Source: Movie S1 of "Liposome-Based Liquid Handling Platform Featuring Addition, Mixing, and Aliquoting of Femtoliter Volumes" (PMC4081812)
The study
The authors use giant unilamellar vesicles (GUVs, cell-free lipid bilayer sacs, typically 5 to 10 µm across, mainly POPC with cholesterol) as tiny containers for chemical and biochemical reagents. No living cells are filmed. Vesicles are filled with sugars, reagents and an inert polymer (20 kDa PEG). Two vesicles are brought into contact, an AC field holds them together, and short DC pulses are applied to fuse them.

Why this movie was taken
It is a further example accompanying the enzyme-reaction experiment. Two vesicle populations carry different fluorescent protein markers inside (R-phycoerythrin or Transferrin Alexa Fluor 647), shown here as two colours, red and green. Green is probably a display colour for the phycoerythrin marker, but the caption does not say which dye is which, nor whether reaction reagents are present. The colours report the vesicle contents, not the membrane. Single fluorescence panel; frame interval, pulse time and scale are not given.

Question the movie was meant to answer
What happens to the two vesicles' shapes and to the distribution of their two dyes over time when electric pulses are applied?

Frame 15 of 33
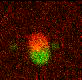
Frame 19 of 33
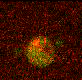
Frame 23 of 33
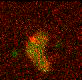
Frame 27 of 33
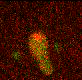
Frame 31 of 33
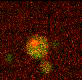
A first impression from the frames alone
One fusion event is followed by budding into two unequal spheres that share mixed contents. Frames: two segregated lumens join at 15, mix and round by 16-17, extend a lobe at 22, neck from 29-30 and form a large and a small sphere at 31, both with both markers. Known: two spheres supply more membrane than one sphere of their pooled volume needs, and PEG depletion favours shapes that reduce excluded volume. Inference: fusion itself may supply the spare area for a division-like cycle with no protein machinery. The daughter has a higher area-to-volume ratio than the mother, so spare area may set its size.

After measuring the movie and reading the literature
Fused vesicles bud unequally, as the paper reports
In this one filmed event, two equal lipid sacs fuse, mix most of their contents and reshape into a large and a small sphere, which is the process the source paper set out to show; why the small sphere is small is not tested.

Two things could not be tested: whether PEG is needed, since no movie lacks it, and what sets daughter size, since there is no membrane dye and no series of parent sizes.

In Movie S1, one event, two vesicles of equal size fuse between frames 14 and 15. By frame 16 the green marker is diluted about two-fold, as expected for pooled equal volumes. The vesicle then becomes floppy: its outline grows while its brightness falls at nearly constant total green. It bends, lengthens, forms a waist and at frame 31 is a large and a small sphere. Frames 32 and 33 repeat frame 31, so the end state is a single picture.

Both spheres carry both markers, with red-to-green ratios of 0.94 in the daughter and 0.87 in the mother outside a red-rich spot. That spot is present in 16 of 16 frames after fusion and stays in the mother, so part of the red content did not mix. An inner compartment of the red parent is likely but not shown.

Movie S3 shows budding at 3 of 3 labelled fusion sites, while 1 of 1 tracked unfused vesicle deforms at frame 79, recovers and stays single. Only 1 of the 3 sites gives a clearly unequal pair; by eye, one ends near-equal and one as three spheres. An unequal pair is thus one outcome, not the rule.

The source paper already reports this sequence, names Movie S1 as an example, attributes it to PEG depletion, states that it never happens without PEG, and draws the repeating cycle. It also says daughter size is uncontrolled.

The daughter-size claim needs correcting. Any smaller sphere has a higher area-to-volume ratio. If area and volume are both conserved, the only pair of spheres that fits is the original pair, so equal parents should give equal daughters. Here the radii are 10.8 and 5.6 pixels. Apparent volume is 0.96 of the start (0.80-1.15), visible area 0.90 (0.80-1.01), and about 61% of spare area is used. Lost or hidden membrane, gained volume, unfinished budding and sizing error all remain possible. The red-channel mother radius (9.4) disagrees with the green, and my attempt to repeat the budget on the S3 pair failed.

The link between spare area and unequal spheres is known in theory for growing vesicles (PMC12113545) and in experiment for deflated two-phase vesicles (PMC8252472). The group's earlier paper was not readable. The observation is real but is the purpose of the movie; only a modest, unproven question about missing membrane is left.

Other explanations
1. Field or pulse alone drives budding: about 0.08. Against: S1 rounds up after fusion and reshapes several frames later; 1 of 1 tracked unfused vesicle in S3 recovers and does not bud. For: n = 1, and S1 does not mark the pulse or say when the AC field is off.
2. Osmotic deflation supplies the spare area: about 0.07. Against: apparent volume 0.96 is kept, and further deflation would leave more spare area, not less. For: the interval (0.80-1.15) allows a 20% loss.
3. For the size mismatch only: (a) membrane lost or hidden in a tube or inner vesicle, about 0.45; (b) volume gained, about 0.2; (c) small daughter size or mother size misjudged, or budding unfinished at the single end frame, about 0.35. Mask choices move the mother by up to 0.6 px and the daughter by 0.2 px.
4. The small sphere is an unrelated vesicle drifting in: very unlikely; the lobe is continuous from frame 22 and carries both markers.
5. The two spheres are already separate: not testable in S1; Movie S2 and the text show that budded vesicles can stay joined by a tube.

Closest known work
Nearest, opened: PMC4081812 (source): same event, mechanism and protein-free cycle. What is left as new is only an area-volume budget for one event.
PMC12113545 (opened): theory; a vesicle with reduced volume between 1/sqrt2 and 1 divides into two unequal spheres fixed by conserved area and volume, equal at 1/sqrt2. Same geometry; area comes from lipid growth, not fusion.
PMC8252472 (opened): phase-separated GUVs; excess area from deflation, symmetric division at osmolarity ratio sqrt2, asymmetric at lower ratios. Same spare-area logic; different source of area, and a phase boundary.
PMC9224789 (review, opened): budding background; passages read did not show the fusion-PEG system.
PMC4598553 (abstract only): recursive protocell cycle with vesicle fusion; different chemistry.
Not readable: the group's earlier fusion-budding paper (ref. 22), known only through the source; the two ids I tried were guesses. It may hold the size analysis.

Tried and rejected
Ring fits to the S3 right-hand pair were unstable (mother 18-32.5 px for the same vesicle). They gave after/before volume 0.80 and area 0.82; this does not support conserved volume, but is too unreliable to use either way. So the area budget was not repeated in a second event. Figs 2-3 sizes are by eye only (bright-field halos, changing focus). The red-channel fit of the mother (9.4 px) disagrees with green (10.8 px), probably because of the red spot; using it would change the budget. Total red is too noisy for a budget. The left S3 site, ending as three spheres, and the middle site, with near-equal bodies, do not fit a general 'one large, one small' outcome.

